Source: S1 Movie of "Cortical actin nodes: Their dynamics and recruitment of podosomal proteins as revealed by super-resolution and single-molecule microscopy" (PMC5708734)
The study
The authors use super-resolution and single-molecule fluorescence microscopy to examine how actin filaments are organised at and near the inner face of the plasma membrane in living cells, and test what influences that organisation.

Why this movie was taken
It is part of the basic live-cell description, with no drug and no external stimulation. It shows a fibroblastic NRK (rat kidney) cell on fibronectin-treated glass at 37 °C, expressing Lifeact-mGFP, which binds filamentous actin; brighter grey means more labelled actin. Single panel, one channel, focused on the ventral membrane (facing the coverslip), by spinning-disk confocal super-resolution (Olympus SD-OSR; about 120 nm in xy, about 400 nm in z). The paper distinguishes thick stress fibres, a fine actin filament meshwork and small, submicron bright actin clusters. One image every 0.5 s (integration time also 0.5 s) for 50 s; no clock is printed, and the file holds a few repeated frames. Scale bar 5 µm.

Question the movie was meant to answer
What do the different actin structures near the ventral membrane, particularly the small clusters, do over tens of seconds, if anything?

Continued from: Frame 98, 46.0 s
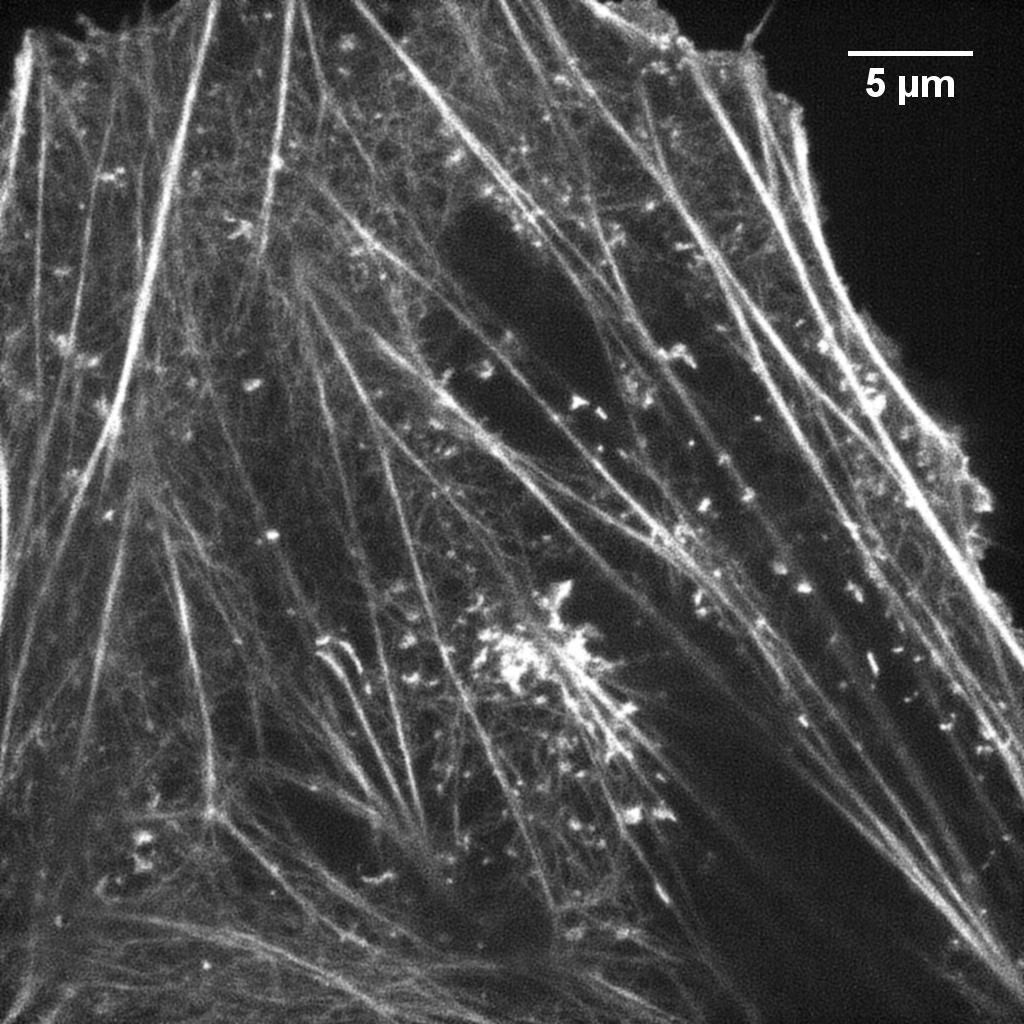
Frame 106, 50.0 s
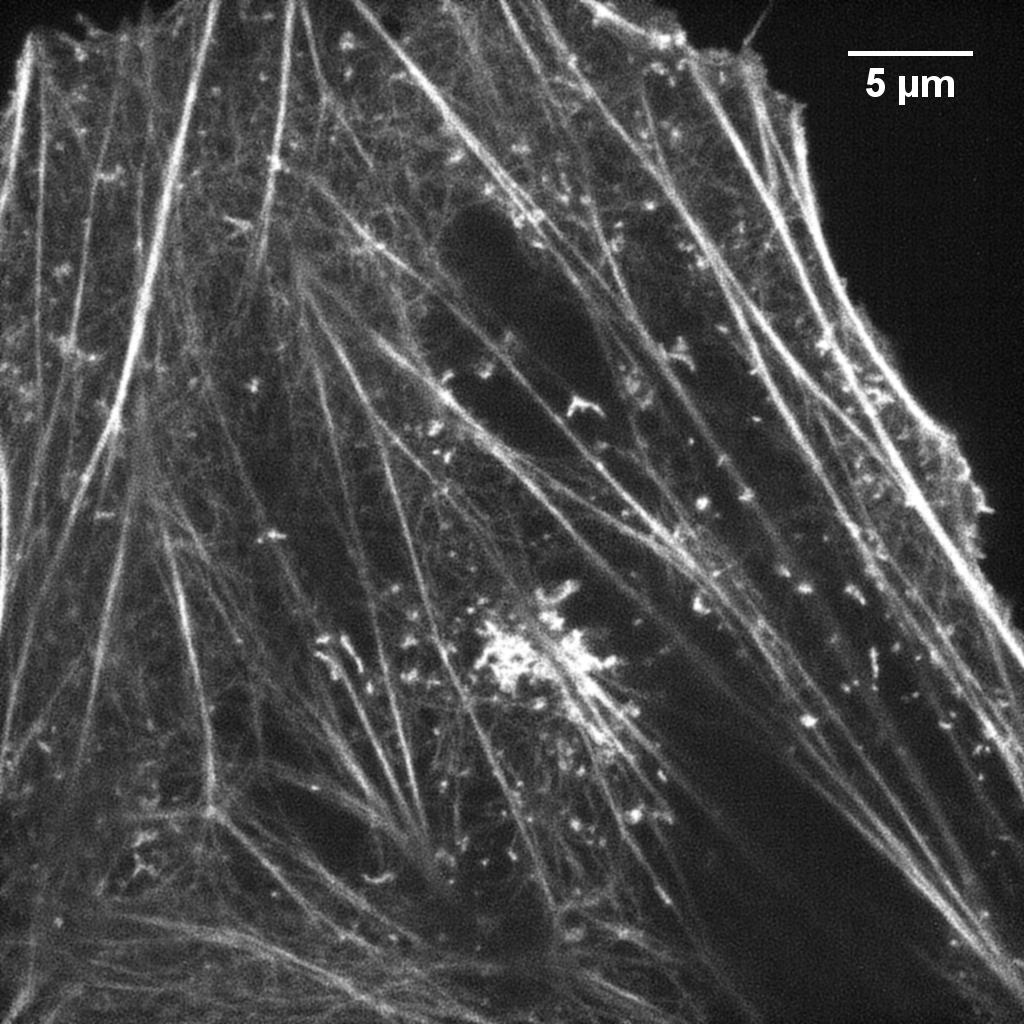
The cell keeps turning over its clusters to the last frame, and neighbouring sites still go opposite ways. In the sparse area, the angular clump extends toward the adjacent rod and joins it into one continuous arch by about 49 s, probably by filament growth or short-range movement. A short rod on the inner fibres swells into a bright round spot. Meanwhile the patch newly built on the outer stress fibre breaks into faint pieces, giving it a lifetime of only several seconds. The lower-left patches loosen into thin branched strands, and the hooked rod beside the fan-out fragments.

In the fan-out, the dense core persists while its upper hook thins and the actin at the tips of the splayed fibres fades.

The edge lobe keeps drawing back slowly, by about 0.1 to 0.3 µm, and ends close to the area it started from, so its protrusion was not consolidated. Over 50 s, then, clusters remodel within seconds by splitting, joining, growing and fading, against a stable stress-fibre layout. Most creep only 0.1 to 0.2 µm in 10 s, though a few move several times that. What nucleates them, and whether membranes are involved, remains unresolved.

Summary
This NRK fibroblast combines a stable actin frame with fast-changing fine actin. Stress fibres keep their layout for 50 s, shifting by less than about 0.25 µm. They probably carry tension to adhesions, as in other fibroblasts, but neither is labelled here. Between them, the meshwork rearranges and submicron clusters grow, fade, split and join within seconds, sometimes hollowing into rings or cups before they go. Where one bundle fans out, crowded clusters open into curls (13.1 s), compact (about 20 s), reopen (about 29 s) and end as a dense mass (50.0 s). In the sparse area, a curved rod forms (26.3 s), breaks into dots (39.4 s) and is followed by an arch (50.0 s). At the free edge, a lobe advances by about 1 µm and rounds out by 13.1 s, turns ragged by about 20 s, draws its upper corner back from about 30 s and ends near its starting area. Opposite changes at neighbouring sites suggest local control of assembly and disassembly, probably fed by a shared subunit pool.

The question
The movie answers much of the question. The small clusters are dynamic without any stimulus. They change shape, brighten, fade, fragment and merge: only about 40% of tracked clusters could still be followed after 10 s and about 20% after 20 s, both minimum estimates because shape changes break tracks. They also creep, typically by 0.16 µm in 10 s, and successive steps of the longer-lived ones tend to keep their direction, with a few travelling nearly 1 µm. Neighbours move largely independently, so this is not drift or bulk flow; one cluster slides along a stationary stress fibre (13 to 29 s). Myosin or polymerisation could drive this, but neither is shown. The fan-out at 13.1, 26.3 and 39.4 s, and the sparse area at 26.3, 39.4 and 50.0 s, show the shape changes best. The movie does not show whether clusters convert into meshwork or fibres, what nucleates them or what they do. Vertical movement through the focal slice could mimic some appearances and losses, and bleaching probably explains most of the gradual dimming, which halves the typical signal.

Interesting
1. The fan-out stays rich in clusters while its members rearrange into curls and rings. It could be a membrane-trafficking, podosome-like or adhesion-remodelling site that keeps nucleating actin, or self-organised rings like those in HeLa cells, which Arp2/3 activity maintains (PMC5316839). I am confident about its persistence, much less about its role. Co-imaging clathrin, caveolin, a membrane dye, paxillin and Arp2/3, then inhibiting Arp2/3 with CK-666, would test this.

2. The edge lobe rounds out, fills with granular actin and draws back within 50 s. A failed lamellipodium or ruffle fits best, because actin fills it as it advances, whereas a bleb first expands without a cortex (PMC4632591). The sequence is clear but its identity is not. A membrane marker with fast 3D imaging, plus blebbistatin versus CK-666, would separate them.

3. The fan-out gains signal relative to the rest of the cell, by at least about 18%, while the meshwork measured simply follows the overall dimming. Actin structures may compete for limited subunits, but the gain is modest and no loss elsewhere matches it, so my confidence is low; bleaching and Lifeact redistribution could contribute. Bleach-corrected imaging of labelled actin, photoactivation at single sites and local Arp2/3 inhibition would test it.

